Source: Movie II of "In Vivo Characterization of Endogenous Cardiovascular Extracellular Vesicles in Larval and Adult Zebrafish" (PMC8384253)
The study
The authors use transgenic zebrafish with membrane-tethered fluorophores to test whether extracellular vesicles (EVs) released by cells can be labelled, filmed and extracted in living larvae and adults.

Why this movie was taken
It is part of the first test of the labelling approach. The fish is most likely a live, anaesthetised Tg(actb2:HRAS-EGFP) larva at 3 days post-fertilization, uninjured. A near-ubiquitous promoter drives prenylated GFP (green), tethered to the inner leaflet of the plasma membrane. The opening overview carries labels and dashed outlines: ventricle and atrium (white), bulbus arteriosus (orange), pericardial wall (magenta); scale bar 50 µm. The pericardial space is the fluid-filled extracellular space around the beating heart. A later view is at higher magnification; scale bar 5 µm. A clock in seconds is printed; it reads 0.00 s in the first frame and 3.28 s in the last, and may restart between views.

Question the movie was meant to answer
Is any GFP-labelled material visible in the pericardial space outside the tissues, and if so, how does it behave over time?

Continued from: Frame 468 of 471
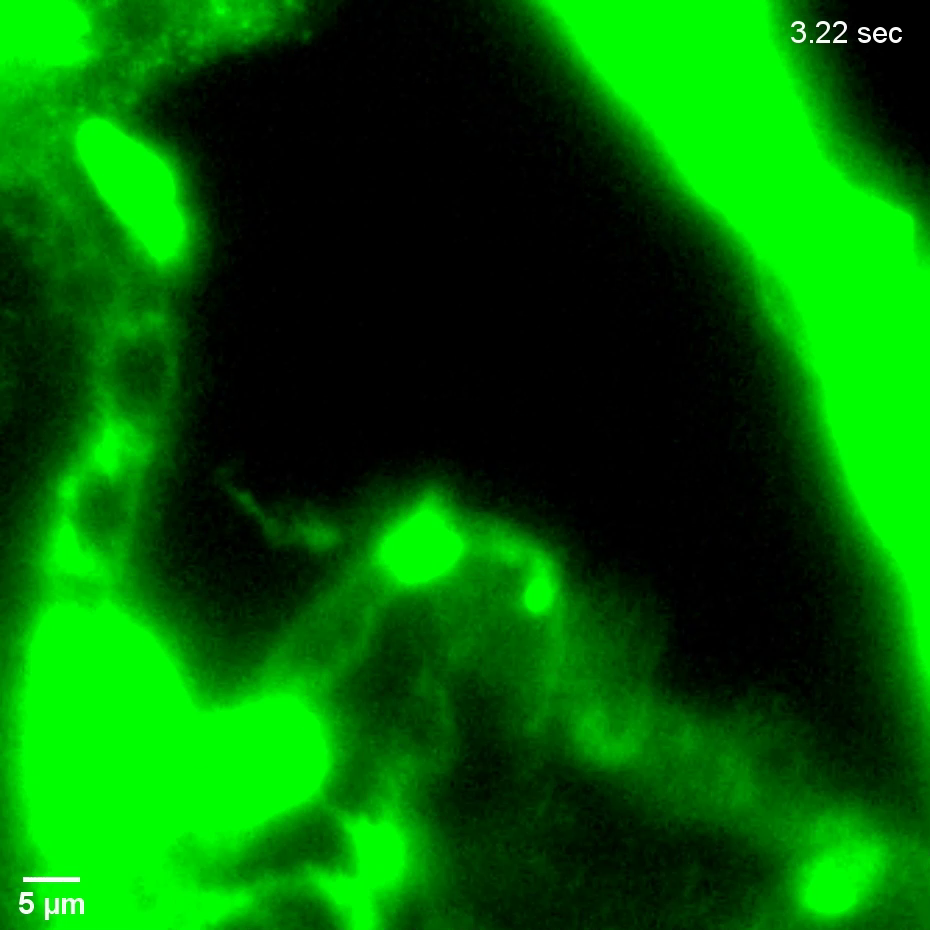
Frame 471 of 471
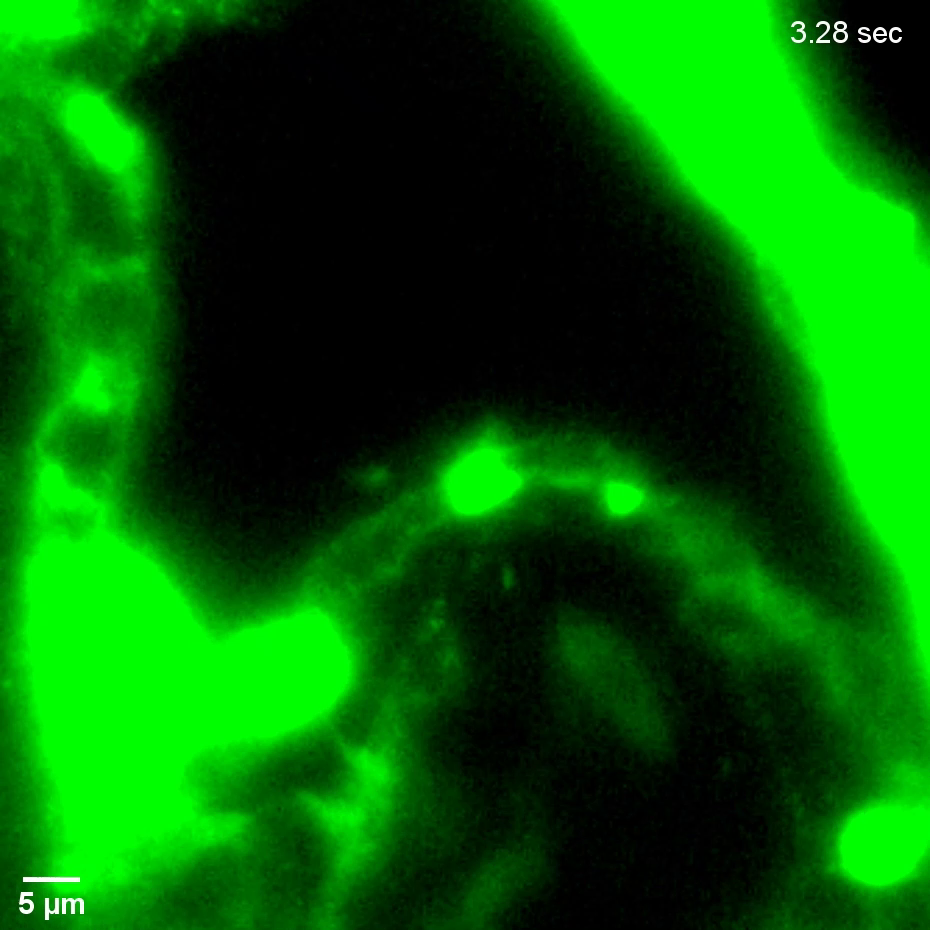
The atrium refills as the ventricle nears the end of its main ejection. The largest roof cell rises 2.5–3 µm in each 0.02 s, about 8 µm in all, while the flank swells toward the unmoving pericardial wall. The junction cells shift about 8 µm toward the ventricle, whose wall draws in slightly. The roof cells have separated only from about 11 to 12.5 µm, so further stretch probably awaits the late, abrupt swing of the junction seen in earlier beats.

Faint bodies enter the atrial lumen, probably blood cells; the one about 16 µm long is probably lengthened by motion. A submicron-wide speck beneath the roof moves about 4 µm in the last step. It could be a vesicle in blood or endocardial membrane, but it is not pericardial.

The strand fades to a 3 µm remnant, still about 9 µm from its surface cell, further supporting attachment. No free EV is distinct in these last moments, so the movie ends with sparse, briefly visible particles probably carried by beat-driven flow, their source cells unidentified.

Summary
The atrium fills the ventricle, which ejects through the bulbus arteriosus, and the chambers' changing volumes move the surrounding pericardial fluid. Membrane-tethered GFP labels nearly all tissue but unevenly, most strongly in the pericardial wall and junction cells. The cycle repeats about every 0.26–0.27 s. In the beat from about 1.02 to 1.28 s the ventricle does most of its emptying by 1.10 s as the bulbus swells; the ventricular wall facing the atrium swings inward late, at 1.18–1.20 s, as the bulbus recoils and the apex lengthens; the atrium then contracts and refills the ventricle. Free specks already flash up in the fluid during this overview. Time is held at 1.28 s while the view enlarges and brightens, revealing two specks; the authors mark one as an EV.

When beating resumes, the marked speck shifts and vanishes while the pericardial wall stays still, whereas the unmarked one rides inward with the ventricular surface. The late wall swing recurs at 1.70–1.72 and 1.96–2.00 s, and atrial contraction reverses it at about 1.76–1.78 and 2.02–2.06 s. Sharp EVs appear at 1.62, 1.68, 1.78, 1.84, 2.04 and 2.14 s, and only faint ones later, at 2.36 and 3.16 s.

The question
Yes: sparse, roughly micrometre-wide or smaller GFP-positive particles appear in the pericardial fluid. In the overview they are visible from 0.18 s, two at once at 0.78 s, and one can be followed for three exposures, 1.00–1.04 s, about 13 µm from tissue. Frames 230 and 290 show the marked speck at 1.28 s, and frame 372 shows another at 1.62 s, about 13 µm from the nearest tissue. Most are seen for one exposure, with steps of several micrometres in 0.02–0.06 s, too fast for diffusion. They therefore probably move with beat-driven flow and cross a thin focal plane. A faint ring at 2.00 s (frame 395) is probably a defocused EV, sharp again at 2.04 s.

The movie answers partly. Presence is clear; continuous paths are not, because identity between frames is inferred. Shedding was not seen, and source cells, true size and EV identity remain unresolved. The speck at the ventricular surface is probably attached and should not be counted as free.

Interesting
1. The atrioventricular junction swings toward the ventricle late in each beat, by about 6–12 µm, after most ejection is over, as atrial roof cells separate to about 16 µm. It may help the last of atrial filling, or it may be pushed by the start of atrial contraction or pulled by the relaxing ventricle. The timing is repeatable, but the cause is not shown. Gated volume imaging with muscle and calcium reporters would separate these.

2. A bent strand about 12 µm long rides beside one atrial surface cell and repeats its folding at the same phase of many beats. It could be a process from an epicardial or precursor cell. I am fairly confident it is attached, but not of its identity. A tcf21 reporter with gated volume imaging would test this, and long filming could show whether it fragments into EVs.

3. EVs return to nearly the same places about a beat apart. From 1.78 to 2.04 s the shift is about 7 µm, and from 1.84 to 2.14 s about 6 µm, both toward the bulbus. One EV may be looping with the heartbeat and drifting slowly, which could carry material between tissues. Confidence is moderate to low, since these may be different particles. Beads injected into the pericardial fluid, filmed in fast volumes with and without reversible cardiac arrest, would map the flow.

